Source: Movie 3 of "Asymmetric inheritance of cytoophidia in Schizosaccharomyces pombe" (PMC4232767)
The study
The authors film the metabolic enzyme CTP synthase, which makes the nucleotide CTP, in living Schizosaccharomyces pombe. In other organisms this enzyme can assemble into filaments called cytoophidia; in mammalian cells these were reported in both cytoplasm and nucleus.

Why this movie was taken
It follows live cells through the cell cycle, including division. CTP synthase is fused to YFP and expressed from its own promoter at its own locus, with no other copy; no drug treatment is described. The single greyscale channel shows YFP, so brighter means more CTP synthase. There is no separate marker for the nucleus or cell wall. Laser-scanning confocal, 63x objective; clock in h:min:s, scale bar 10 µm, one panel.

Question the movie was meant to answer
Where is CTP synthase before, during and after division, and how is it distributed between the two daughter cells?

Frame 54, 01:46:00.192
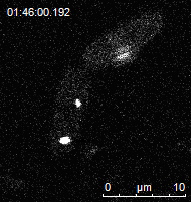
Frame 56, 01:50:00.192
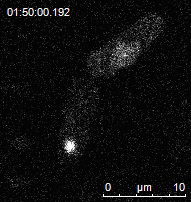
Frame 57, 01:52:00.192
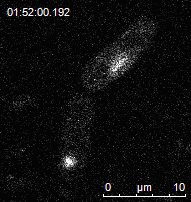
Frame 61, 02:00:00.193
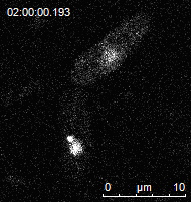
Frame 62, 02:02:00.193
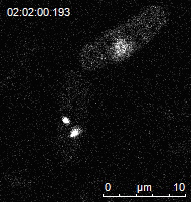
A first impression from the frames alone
Two daughters with filaments coexist with clearly different soluble enzyme levels. Seen: from about 106 min both daughters contain concentrated enzyme, yet the sister's diffuse pool is far dimmer than the neighbour's, about half by 120 min and still so near the end. Before 98 min the pools were similar, although only the neighbour had visible assemblies. Inference: if filaments simply buffered free enzyme at one critical concentration, both filament-bearing daughters should settle at the same level. Instead the long-standing assemblies coexist with a high pool and the new ones with a low pool. Possibilities include different nucleotide or glutamine states in the two siblings, young filaments with more growing ends, old bundles capped or slow to exchange, or the neighbour's assemblies lying in the nucleus and exchanging poorly with the cytoplasm. The notes record the drop but not this conflict with a single threshold.

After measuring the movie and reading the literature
Sister cells keep unequal free enzyme beside filaments
In one filmed pair of sister yeast cells, the sister that built its first CTP synthase filaments lost about half of its freely spread enzyme and stayed low, while the other sister, which also had bright filament-like assemblies, kept roughly twice as much or more.

What could not be tested comes first. No movie follows a second new filament, and there is no z-stack, FRAP or nuclear marker, so the cause is open and the main claim rests on one pair of sisters.

Fission yeast cells carry CTP synthase both spread through the cell and packed into filaments. Here the upper daughter inherits the assemblies and the lower starts without. The first reader saw that, once both have assemblies, the lower cell's diffuse enzyme is dimmer, and argued against one critical concentration that fixes free enzyme.

The observation holds in this pair. The lower cell's diffuse signal is 23.1±1.0 just before the drop and 9.9±1.1 at the end; the upper goes from 27.4 to 24.9. The lower is dimmer in 15 of 15 frames from 54 to 68, with bright assemblies in both. The fall starts as the first spot appears and takes about 15-20 min. Focus is an unlikely cause: the cell's width predicts 21.5-23.1, but 9.1-15.9 was seen in 7 of 7 frames. Glow does not explain it either. Clipping of dark pixels could shrink the contrast to about 0.57.

Some measurements count against the simple story. At birth the lower cell already read 0.56-0.70 of the upper with no assembly in view. Its in-plane total is similar before and after (53.8, 49.9), but it had been rising and then stopped. That may be saturation, assembly out of plane, or less synthesis. The upper level drifts up slightly, so that cell may not be at balance.

The interpretation is therefore partly supported. One other testable sibling pair, in the group movie, is also unequal (43.6, 9.3), and five assembly-bearing cells there span 9.2 to 43.6, with depth unmeasured. In the other division movie a filament-bearing and a filament-free sister are equal in 4 of 4 late frames, and 5 of 6 earlier ones are close. By eye, the fixed cells of Fig. 1 and the pairs of Fig. S3 look alike in diffuse level. So unequal levels occur, but I do not claim a rule.

The nearest paper, on bacterial CTP synthase, already gives a threshold, a nucleation barrier and dependence on CTP and substrates; clamping is also not expected in multicomponent assemblies. Asymmetric total enzyme, slow or capped inherited filaments and nuclear confinement remain possible. The source paper's Fig. 6 shows the dim sister, even about 20 min later, without describing its diffuse pool. I found no paper comparing sisters' free pools, in a search limited to open papers and mostly to passages. A modest new case of known polymer behaviour.

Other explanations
1. Focus, tilt or depth: about 10-15% as main cause of the late difference. For: early 0.6 ratio with a narrower outline; single plane. Against: width-based prediction 21.5-23.1 vs 9.1-15.9 observed, both ends of the cell equal.
2. Glow from the upper bundle: about 5%. Against: ratio unchanged up to 3.2 µm from bright pixels.
3. Offset or clipping: alters the fold, not the direction (at most about 0.57).
4. Unequal total enzyme after asymmetric inheritance: about 40% as a contributor. For: in-plane totals about 102 vs 50 at the end, though the upper total includes movement of its bundle into focus. Against as a full account: a shared threshold should turn extra total into filament, not free enzyme.
5. Upper cell out of equilibrium (few or capped ends, nuclear confinement): about 30%. For: its in-plane assemblies are absent or small in many of frames 29-49 and grow later; slight upward drift. Against nuclear only: Fig. 6 draws both C- and N-cytoophidia in it. No nuclear marker.
6. Stress or enzyme loss in the lower cell: about 10%. For: total stops rising and elongation is slower. Against: total does not fall clearly.

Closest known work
Nearest: PMC4126345 (opened at passages): purified E. coli CtpS assembles above about 1-2 µM, with a modelled nucleation barrier, promoted by CTP and opposed by substrates. Same: threshold, barrier, nucleotide dependence, storage of enzyme in filaments. Different: in vitro, not sister cells. PMC4232767 (source, opened): same pair, de novo filament; no pool measurement. PMC8289413 (opened at passages): free levels need not be clamped in multicomponent condensates; other systems. PMC6868507 (opened at passages): S. pombe cytoophidia dissolve in cold, re-form within 5 min; marks pairs of cells with asymmetric CTPS distribution during cold; no free-level comparison in passages read. PMC11432714, PMC6779450, PMC10779087, PMC6292696, PMC8641951 (opened at selected passages only): no sibling free-pool comparison found. Left as new: a timed drop of the free pool in one sister and a lasting difference from the other, in one pair.

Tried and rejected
Threshold segmentation failed for the dim lower cell after about frame 56; replaced by fitted outlines. Mother as shared-cytoplasm control: frame 20 is nearly flat along the axis, but frames 21-28 have a brighter upper half with assembly glow, so it does not cleanly rule out an optical gradient. Upper total not trusted as mass. In the other division movie the fixed box missed the upper cell in frames 60-62. Fitted length of 12.9 µm at frame 59 is a fit error. An apparent growth stop in the lower cell weakened to slower growth and is not claimed. The earlier statement that both plateaus are flat was narrowed: only the lower one is.

